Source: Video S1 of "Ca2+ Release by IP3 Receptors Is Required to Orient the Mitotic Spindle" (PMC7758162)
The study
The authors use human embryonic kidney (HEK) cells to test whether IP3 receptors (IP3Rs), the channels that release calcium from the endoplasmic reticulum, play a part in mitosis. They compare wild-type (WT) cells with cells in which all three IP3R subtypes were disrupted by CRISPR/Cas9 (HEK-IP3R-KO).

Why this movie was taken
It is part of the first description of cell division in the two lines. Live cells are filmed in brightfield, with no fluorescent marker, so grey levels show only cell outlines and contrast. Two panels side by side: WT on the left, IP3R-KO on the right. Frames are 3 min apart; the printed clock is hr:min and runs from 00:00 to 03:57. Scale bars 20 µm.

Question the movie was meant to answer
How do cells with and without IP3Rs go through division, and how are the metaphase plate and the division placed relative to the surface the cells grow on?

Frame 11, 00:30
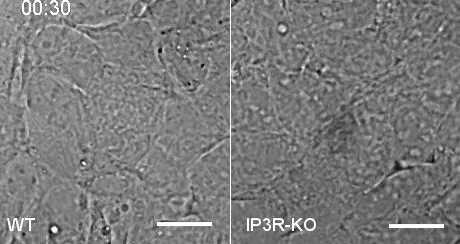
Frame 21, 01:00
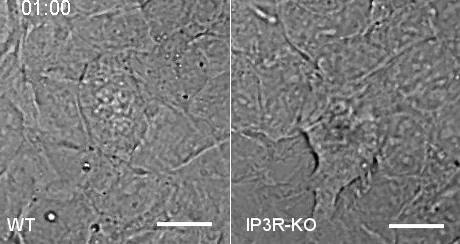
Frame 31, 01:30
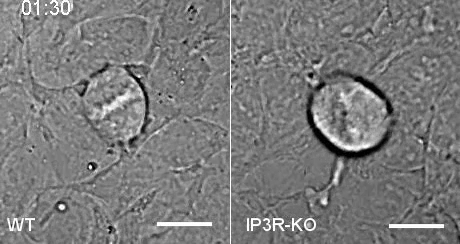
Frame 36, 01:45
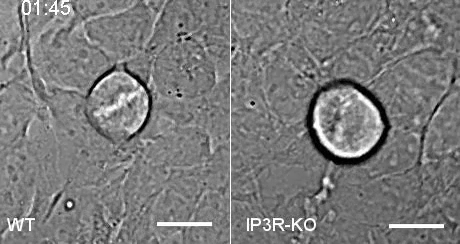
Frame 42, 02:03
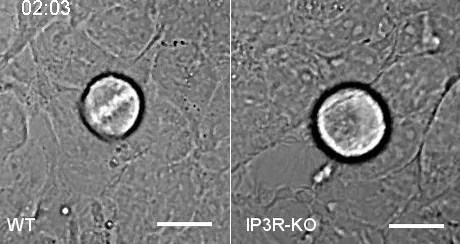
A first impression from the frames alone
The KO plate turns one way through a large angle and leaves side view only as rounding finishes. The KO plate first forms edge-on. It then sweeps roughly 80° in the plane of the sheet (01:12-01:30) while the cell retracts its tail. It is lost from side view at 01:30-01:39 and never clearly returns. So the plate seems to form normally placed, and the fault is in holding that orientation. The WT plate turns about 30°, then locks. The loss coincides with loss of anchorage, which suggests that cortical or adhesion cues stop restraining astral microtubules. Tilt is inferred, because the interior blurs as the cell gets taller.

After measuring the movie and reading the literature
Chromosome plate turns, then tips, without IP3 receptors
In a human cell lacking IP3 receptors, the row of chromosomes first stood side-on, swung round by roughly a right angle and then slowly faded from side view; the authors already report such rotation, and a normal cell in their other movie also swings about 80 degrees and probably tips briefly just before dividing.

No movie here has depth, so tipping of the spindle is inferred in every cell. What can be seen is limited to one mutant and one wild-type cell in Video S1, and three labelled cells in Video S2.

In the S1 mutant, the chromosome plate first appears side-on while the cell is half spread. From 01:09 to about 01:33 it turns roughly 90-100 degrees. One frame is unreadable and only three clear the background test by filter alone, so direction is likely rather than proven. The tail base moves only 14 degrees meanwhile, so the cell body does not carry the plate round. The dark rim closes at 01:39, but a weak bar returns at 01:45 and the interior becomes featureless only at about 02:03-02:06. 'Lost as rounding finishes' is therefore too sharp. The S1 wild-type plate turns about 30 degrees and remains visible after full rounding, so rounding by itself does not hide a plate, though the mutant is larger.

The labelled cells repeat the pattern only in part. Mutant S2B turns about 115 degrees while flat; from about 00:37 the bright spindle end lies 13-27 pixels from the chromosomes, against 1-6 in wild type for most of metaphase. That is consistent with one pole leaving focus. But its poles were already unequal at about 00:20, before rounding, a first pole measure missed the effect, and the cell finally divided in the plane. Mutant S2C is asymmetric from its first frames, so its start is unknown. Wild-type S2A also turns about 80 degrees and shows the same asymmetry for a few minutes before anaphase. Large in-plane turning occurs in 2 of 3 mutant and 1 of 2 wild-type cells. Flat first, tipping later fits 2 of 3 mutants; what differs is how long asymmetry lasts.

Cause is untested. Lost anchorage is disfavoured: the tail persists in both mutants with a clear one, and the authors find normal contact areas and aligned NuMA from which the spindle departs. Their own explanation, uneven astral microtubules and poor coupling to NuMA, fits better.

The paper already states that the mutant plate rotates before a perpendicular division, pictures side-on then vanished plates in Fig S1D, and describes horizontal and vertical rotation in S2B. Combined in-plane and z-axis rotation is known after BAG3 loss. What remains is timing against rounding in one unlabelled cell: a question for 3D tracking, not a finding.

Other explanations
Percentages are judgements and overlap. (1) Optical loss in a larger, taller cell hides an upright plate: 20%. For: size, single focal plane, weak bar returning. Against: WT plate visible when fully round; different-height daughters. (2) Whole cell rolls: 10%. Against: tail bearing moves 14 deg while the bar turns about 90; after 01:39 a roll within a fixed tail bearing is not excluded. (3) The in-plane turn is normal spindle searching: 65%. For: 1 of 2 WT cells turns about 80 deg; known in HeLa. Against: the S1 WT turns only about 30 deg. (4) Already modestly tilted at assembly: 35%. For: S2C asymmetric from the start, S2B pole imbalance from about 00:20. Against: side-on plates early in S1 and S2B. (5) Lost adhesion or retraction fibres as cause: 10%. Against: persistent tails; the paper reports normal contact areas, misalignment in isolated cells, and aligned NuMA. Not directly tested here. (6) Tilt before anaphase is a passing normal event: 20%. For: WT S2A offset 18-19 px at f75-78; S2B returns to plane. Against: about 3-4 min in WT, about 22 min or more in S2B.

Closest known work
PMC7758162 (opened; source): the same rotation and tilt, same cells; lacks timing against rounding. PMC4619738 (passages opened): nearest other result. BAG3 or HSPB8 loss in HeLa gives large xy spindle movements plus z-axis rotations live, about 52.8% of BAG3-depleted cells against about 20% rocking in controls; different gene, and there retraction fibres are disorganised. PMC7521479 (passages opened): HeLa spindles turn in plane in rounded cells, LGN-dependent; no tilt. PMC4958339 (passages opened): normal fly disc spindles vary widely in tilt until anaphase; other tissue. PMC4910015 (passages opened; abstract): edge retraction correlates with spindle axis. PMC5603589, PMC12179144: abstracts only. Left as new: only the alignment of the KO turn and fading to rim closure in one cell.

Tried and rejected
Rim circle fit with projection variance: failed on KO. S2B spindle length as tilt gauge: confounded by prometaphase shortening and defocus, segmentation lost at times. Summed tubulin asymmetry: did not separate S2B and locked onto a wrong object in S2C; replaced by the offset measure with the S2C box corrected, so that measure was chosen after seeing the first fail. H2B aspect near 1 as proof of tilt: rejected, because WT does the same at anaphase onset. My earlier statement that WT S2A shows no tilt is withdrawn. Eight literature searches found no IP3R time course against rounding.

